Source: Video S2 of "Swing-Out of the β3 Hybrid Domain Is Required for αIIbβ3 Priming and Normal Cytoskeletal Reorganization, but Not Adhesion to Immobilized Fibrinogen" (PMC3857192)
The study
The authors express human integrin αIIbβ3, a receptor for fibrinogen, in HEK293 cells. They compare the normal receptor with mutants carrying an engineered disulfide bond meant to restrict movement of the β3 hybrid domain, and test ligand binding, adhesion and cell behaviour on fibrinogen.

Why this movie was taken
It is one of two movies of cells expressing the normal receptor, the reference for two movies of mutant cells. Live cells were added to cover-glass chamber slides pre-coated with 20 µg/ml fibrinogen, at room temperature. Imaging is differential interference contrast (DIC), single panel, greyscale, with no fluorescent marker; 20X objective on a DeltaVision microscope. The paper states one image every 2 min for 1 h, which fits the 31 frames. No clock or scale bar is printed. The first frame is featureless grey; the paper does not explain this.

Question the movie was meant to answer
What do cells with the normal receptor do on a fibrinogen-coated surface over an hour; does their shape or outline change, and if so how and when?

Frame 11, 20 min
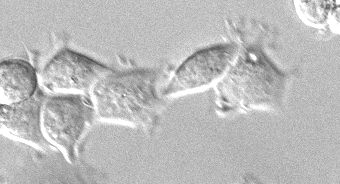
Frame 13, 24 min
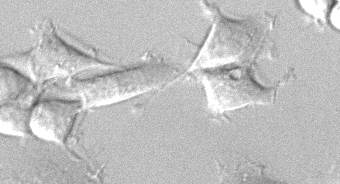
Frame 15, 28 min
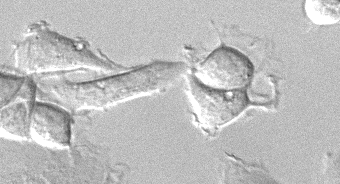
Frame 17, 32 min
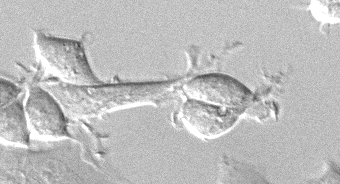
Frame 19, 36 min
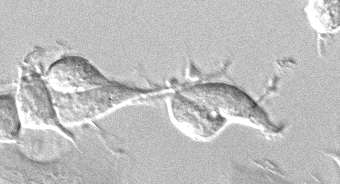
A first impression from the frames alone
Two touching cells swap order in the row by turning about each other through roughly half a turn. At 18 min the domed cell lies on the inner side and the cell with the bright inclusion forms the end of the row. By 24-26 min the domed cell lies above its partner, and by 40-44 min it is the end cell while the inclusion-bearing cell is inner and joined to the cable. The inclusion can be followed in nearly every frame, so the swap is not a labelling slip. Both cells move clockwise as viewed, and since the displacement is between the two cells, field drift cannot explain it. Coordinated rotation of cell doublets is known on confined adhesive islands and in epithelial cells; here it occurs on uniform fibrinogen in spreading HEK293 cells and seems to hand the cable from one partner to the other. Probably unequal anchor loss and regrowth on opposite flanks drives it, but a passive roll under cable tension is also possible. The notes describe each shape change but not the swap.

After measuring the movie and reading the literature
Two touching cells swing round and trade places
In one movie, one pair of touching kidney-derived cells on fibrinogen turned about each other through half a circle in about 22 minutes and kept their new order; cell pairs are already known to do this, and the cause here was not tested.

The swap is real, once. At 18 min the domed cell lies left of the cell with the bright inclusion; by 40 min it lies right of it, and it stays there to 60 min. Hand outlines give a clockwise turn of 184 degrees in 22 min, with 10 of 11 steps in that sense. A seeded watershed gives 163 degrees and 9 of 11, with poor borders in several frames. Translation cannot change the pair angle, and both cells can be followed from frame to frame.

What drives the turn is untested. There is no label, inhibitor or cut cable. Loss of grip on one flank and regrowth on the other is the likeliest cause, at about 55%; a passive swing on the taut cable remains plausible for the second half.

The counts argue for caution. A lasting half-turn occurred in 1 of 5 pairs followed, 1 of 3 among spread normal-receptor pairs. A second pair in the same movie turned about 150 degrees clockwise and then reversed. The pair in Video S1 turned about 83 degrees counterclockwise and came partly back. Unspread mutant pairs rocked over 65 and 99 degrees, once by 98 degrees in 2 min. Large turns therefore need no spreading, and there is no common direction.

In the one pair with a landmark, the turn had two parts. First the domed cell moved over its partner: the axis turned 84 degrees while the inclusion kept its bearing. Then the axis turned 84 degrees and the inclusion 92. This rests on hand-drawn centres and one inclusion, and the two angles part again after 38 min. The cells drew together in mid-turn (67 to 29 px) and lengthened afterwards, but distance and angular speed were not significantly related.

The cable's node touches both cells at first and the cable is later continuous with the inclusion cell's tail. A hand-over fits, but DIC cannot show which membrane is whose.

The passages I read in the source paper describe spreading from about 15 min and do not report the swap; its spreading figures are fixed cells and cannot show it. The nearest result I opened is on MDA-MB-231 doublets, 57 tracked on ordinary dishes, which rotate by position swapping with occasional reversals. Lack of confinement is therefore not new. Zebrafish hair-cell pairs make a single half-turn with a similar dip in distance. What is left is a new cell type and an early-spreading, tethered setting, seen in full in one pair.

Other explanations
1. Passive swing under tension of cable and retraction fibres, about 28%. For: the pair hangs on a taut process and ends in line with it; the inclusion turns with the axis in f13-20. Against: in f10-13 the domed cell climbs over a partner that does not turn, while the neighbour is still broad. Untested: the cable was not cut.
2. Jostling by medium flow, slide movement or loose attachment, about 13%. For: an unspread mutant pair turned 98 degrees in one 2 min step (S4 f14-15). Against: that rocking has no net direction, and the S2 pair is spread and anchored.
3. Labelling slip or drift, under 2%. Inclusion and continuous outlines speak against a slip; translation does not change the pair angle.
4. A coordinated, handed rotation programme, about 2%. Counts speak against it: 2 of 3 spread pairs clockwise, 1 counterclockwise, 2 of 3 partly reversing, and the main pair stops at the half-turn.

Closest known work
Nearest: PMC8491951 (opened by passages). MDA-MB-231 doublets on a 2D culture dish without confining pattern almost invariably rotate; 57 tracked; described as continuous position swapping rather than rigid rotation; reversals intermittent; mean period 305 ± 371 min; modelled by self-propulsion plus adhesion. Its discussion cites earlier breast epithelial doublets and confinement-free rotation in models. Same: two adhering cells swap by turning, unconfined, with reversals. Differs: cancer cells over many hours, against HEK293-αIIbβ3 in the first hour of spreading on fibrinogen, one half-turn in 22 min, tethered in a row; its distance-speed anticorrelation was not reproduced here.
PMC10259515 (opened by passages): zebrafish sibling hair cells invert by up to 180 degrees; centre distance dips mid-turn and recovers; a turn of at least 90 degrees counts as inversion. Same: single half-turn with a distance dip. Differs: in vivo, with Notch1a/Emx2-dependent cell asymmetry.
PMC5161303 (search opening only): colliding cells on stripes may walk past one another.
PMC9943890 (search opening only): rotation of freely expanding T84 colonies; many cells.
Left as new: the cell type and the early-spreading, tethered setting.

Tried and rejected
My earlier argument that spread pairs turn furthest is withdrawn: the S1 spread pair (83 degrees) turned less than the range of the S4 unspread pair (99). 
Consistent handedness: rejected. Rigid rotation throughout: not supported. Distance versus angular speed: not significant. 
Watershed as independent confirmation: confirms order, but poor borders and two backward steps. 
Mutant as a receptor control: not usable, since those pairs barely spread and still rock. 
Overlay of the eye-placed points on S3 and S4: the pair marks sit off the cells in S4 f17, both shifted the same way; the S4 range is set by f14 and f26/f15, where they lie on the cells. 
No substrate-fixed landmark was used, so absolute paths are not reported. Literature searches for HEK293 pair rotation returned nothing relevant, which is weak evidence.

